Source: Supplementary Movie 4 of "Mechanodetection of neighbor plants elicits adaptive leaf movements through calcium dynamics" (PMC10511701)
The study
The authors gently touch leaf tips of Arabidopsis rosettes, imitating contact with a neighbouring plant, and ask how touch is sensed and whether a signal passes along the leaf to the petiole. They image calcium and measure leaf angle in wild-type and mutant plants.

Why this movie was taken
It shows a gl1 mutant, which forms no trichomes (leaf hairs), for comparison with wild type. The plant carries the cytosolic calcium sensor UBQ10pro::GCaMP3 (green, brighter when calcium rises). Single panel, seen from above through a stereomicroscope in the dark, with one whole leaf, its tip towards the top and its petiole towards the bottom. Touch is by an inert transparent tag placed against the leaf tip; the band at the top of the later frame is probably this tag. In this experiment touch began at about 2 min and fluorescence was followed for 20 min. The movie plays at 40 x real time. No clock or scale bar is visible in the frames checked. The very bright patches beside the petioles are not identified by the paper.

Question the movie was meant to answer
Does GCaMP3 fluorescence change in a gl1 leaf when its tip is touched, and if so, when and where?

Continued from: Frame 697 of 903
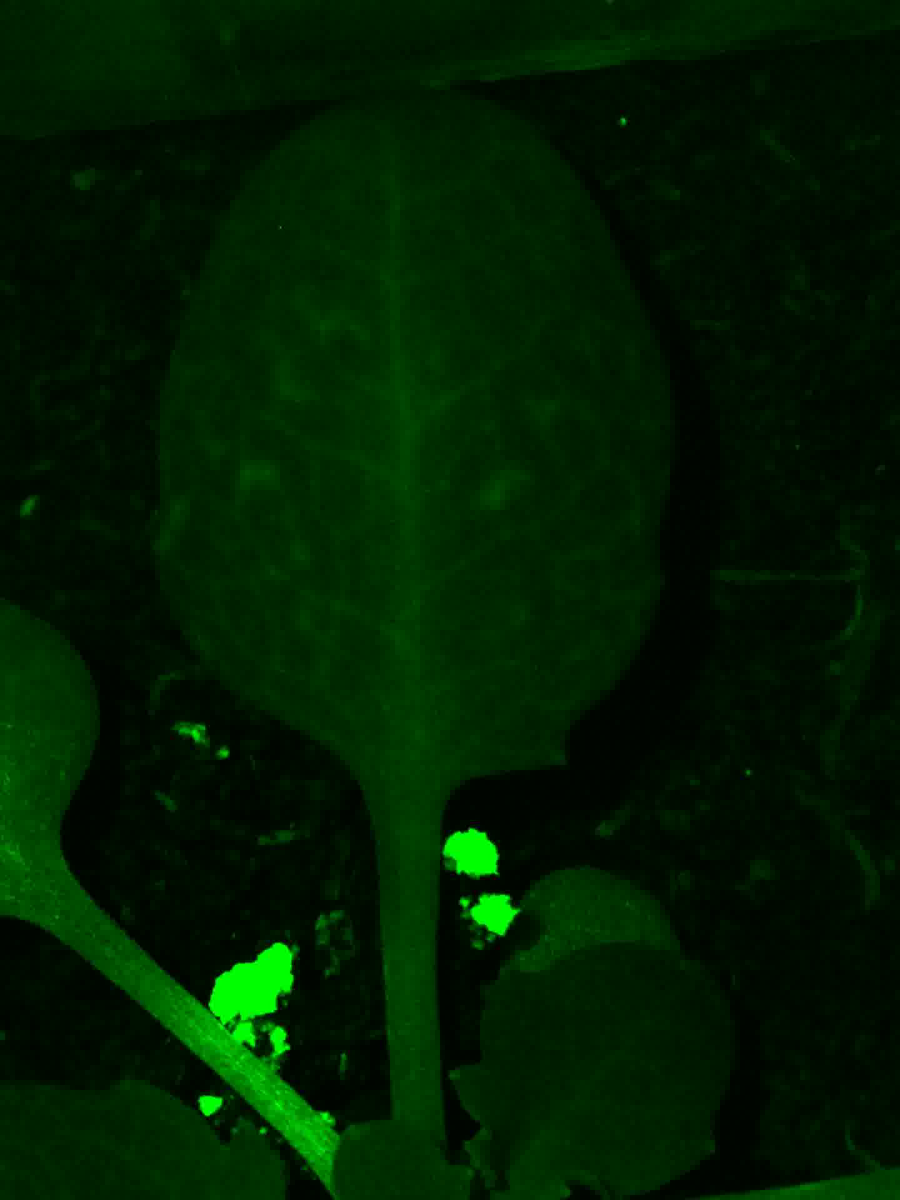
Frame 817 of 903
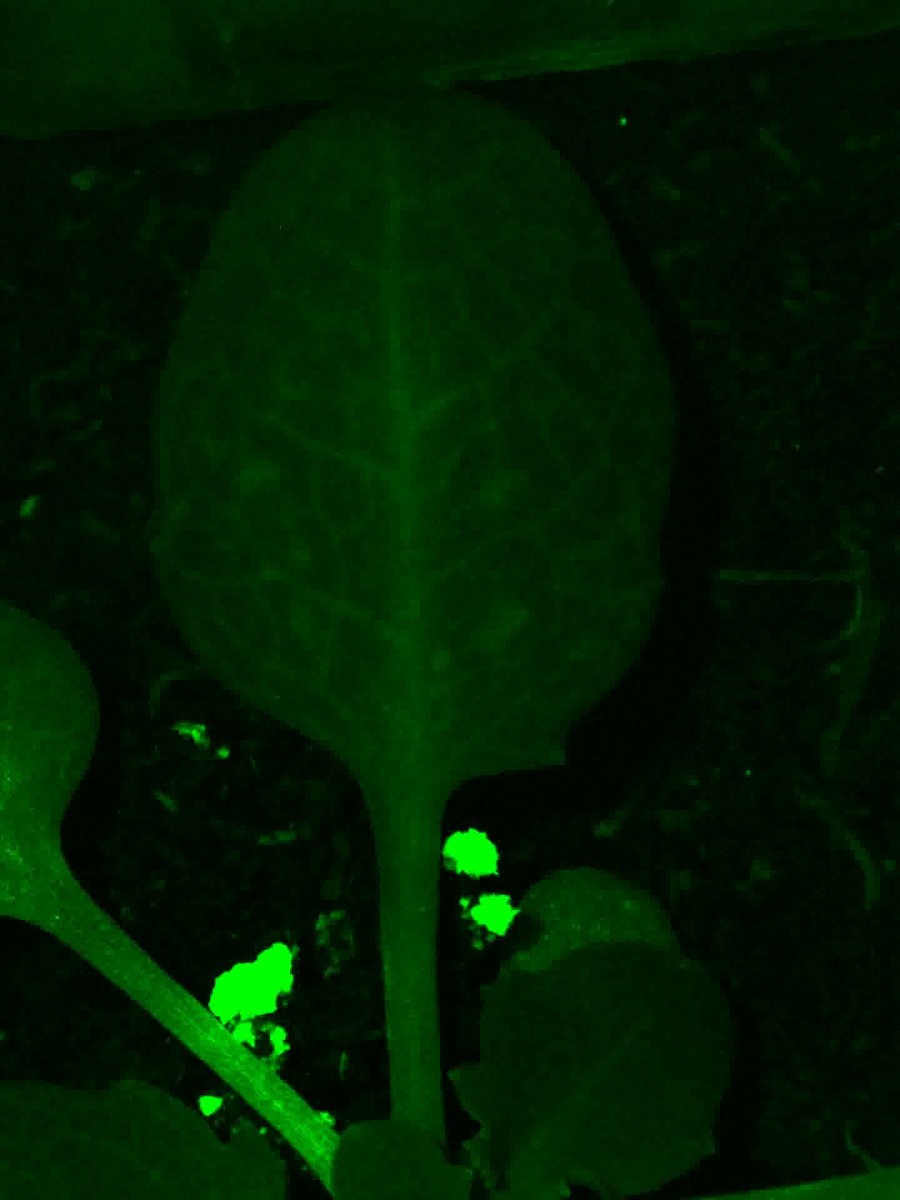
The mid-blade cell groups return toward calcium rest in the order in which they lit up, while GCaMP3 in the rest of the leaf levels off high, about sixteen minutes after the tag arrived if the movie spans 20 min. The tipward islands fade first; the lower ones on both sides of the midrib peak later and linger faintly. Each stays bright for roughly three to four minutes. A fainter patch then appears in the basal half, with a small focus beside the midrib, so the baseward sequence continues without a visible front joining the islands. Bleaching or fixed sensor differences would hardly make patches rise and fall in place, so slow local calcium transients are likelier; Ca²⁺-ATPases and vacuolar Ca²⁺/H⁺ exchangers probably clear the excess.

The order could reflect a slow diffusing cue, or tip-to-base differences in cell age and light sensitivity; the frames cannot separate these.

The midrib stops climbing at about one and a half times its pre-touch level, and the petiole reaches about 30% above its own. Untouched leaves reach a comparable plateau, so the leaf-wide rise probably reflects the whole plant's condition. The tip margin still shows no flare.

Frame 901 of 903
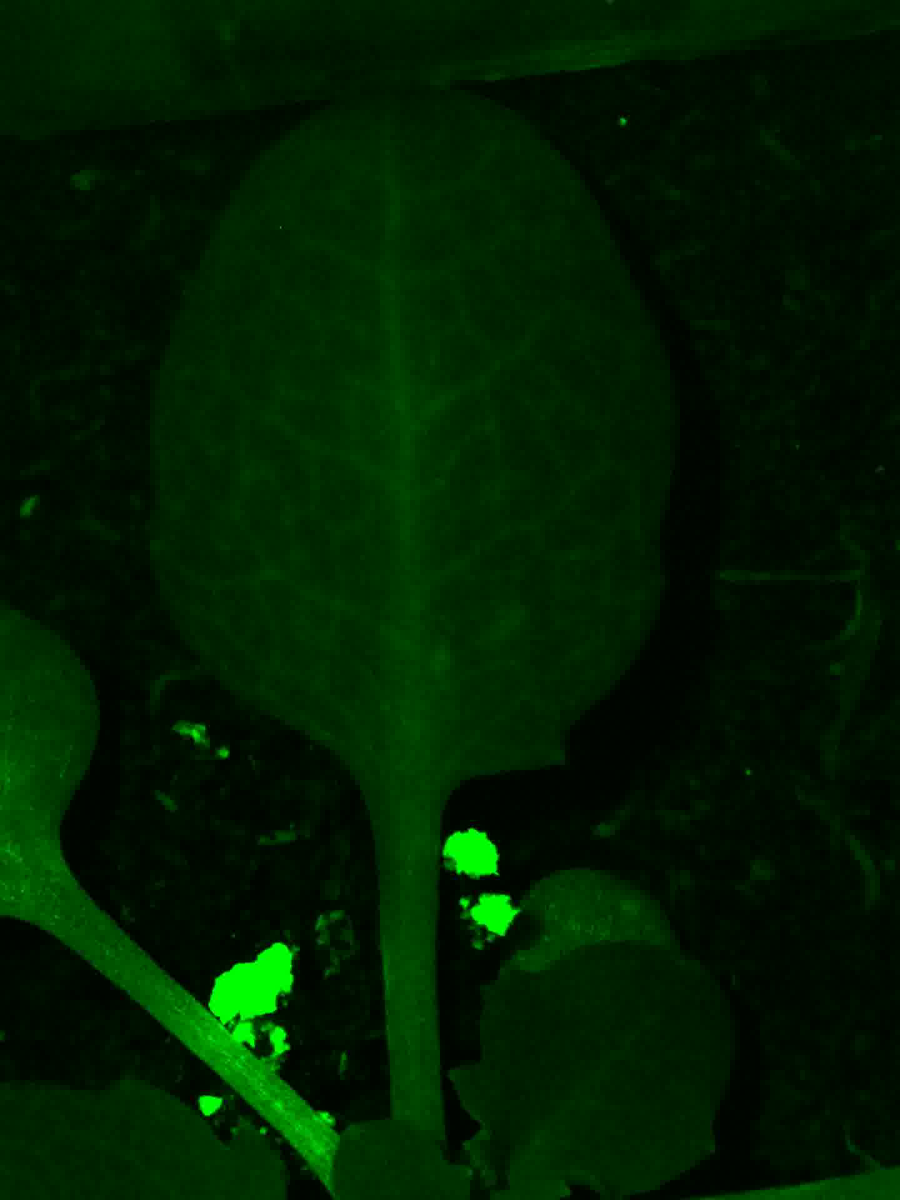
The last cell groups settle back toward calcium rest, while the gl1 leaf as a whole ends the recording brighter than it began, almost eighteen minutes after the tag arrived if the movie spans 20 min. The lingering mid-blade islands fade where they stand, the basal-half patch dims after them, and a small focus beside the midrib stays faintly visible. None has recruited the tissue between, as expected if local calcium entry stays below what would trigger a relay and pumps then clear it.

GCaMP3 in the midrib holds at about one and a half times its pre-touch level, in the petiole about a third above and in the blade about a quarter above. These plateaus outlast the islands, so the two probably have separate causes, and untouched leaves share them.

The tip never flared and no peak travelled to the petiole. In the authors' wild-type touch movie the contacted tip roughly doubles in brightness and then the midrib behind it peaks, so gl1 lacks that tip-centred signal. This fits trichomes being needed to launch it, though one leaf of each kind and unknown contact force leave room for doubt.

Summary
Arabidopsis leaf cells keep cytosolic calcium low, so a stimulus that opens channels makes GCaMP3 brighten. In other work, brushed or flicked trichomes send calcium waves into the cells around them, and gl1 leaves largely lack these (PMC8904797). This hairless gl1 leaf tests whether the remaining cells launch a signal when the tip is touched.

The leaf was steady until the tag arrived at about 2 min, taking the movie as 20 min long; a few seconds of tip brightening then were probably stray light. GCaMP3 next fell by about 10–20% along the midrib (lowest near 4 min) and in the petiole (near 5 min), and by 6–17% in the blade (near 6 min). From then on the signal rose slowly, first in the tip half of the midrib and last in the petiole. It levelled off from about 17 min at roughly 1.5 times the pre-touch level in the midrib, 1.3 in the petiole and 1.2–1.3 in the blade. Untouched leaves rose too, so this is probably a plant-wide drift. From about 12 min small mid-blade cell groups brightened in place, in tip-to-base sequence, and then faded. The touched tip itself never flared.

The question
Yes, GCaMP3 changes, but not as a touch flare at the tip. It first dips in the midrib and petiole (frames 95–277) and then rises through the leaf over many minutes (frames 337–901), with local islands in mid-blade (frames 545–870). Untouched leaves of the same plant rise alongside, and one dips alongside. In the authors' wild-type movie the touched tip roughly doubles in brightness about 11 min after contact and the midrib behind it peaks next; no such tip-centred peak occurs here.

The movie answers the question partly. It is clear about the lack of a large tip response. Weak calcium entry at the shaded tip could be missed, contact force is unknown, and neither the dip nor the rise can be assigned to touch without an untouched gl1 plant imaged in the same light.

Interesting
1. After the tag arrives, midrib, petiole and blade dim and then recover beyond their starting level (frames 95–901), while soil changes far less. A true fall in resting calcium, an effect of moving the plant, or a response to excitation light could each contribute. I am fairly sure of the signal change, not its cause; an untouched leaf and the authors' glr triple mutant also dip and rise. Image untouched gl1 and wild-type plants in the same and weaker light with a ratiometric sensor, plus phot1 phot2 mutants.

2. Mid-blade cell groups light up one after another from tip to base, each for about three to four minutes, without a joining front (frames 545–870). A slow diffusing cue or an age gradient in excitability could set the order. I am moderately sure it is calcium. Repeat with untouched leaves and with a calcium-channel blocker such as La³⁺.

3. The untouched neighbour's blade surges twice by about a third, peaking about seven minutes apart (near frames 193 and 510). The first follows tag arrival closely, so moving the pot may have set it off, but the second has no visible trigger. I am fairly sure these are calcium transients. Image undisturbed rosettes to see whether they occur spontaneously.

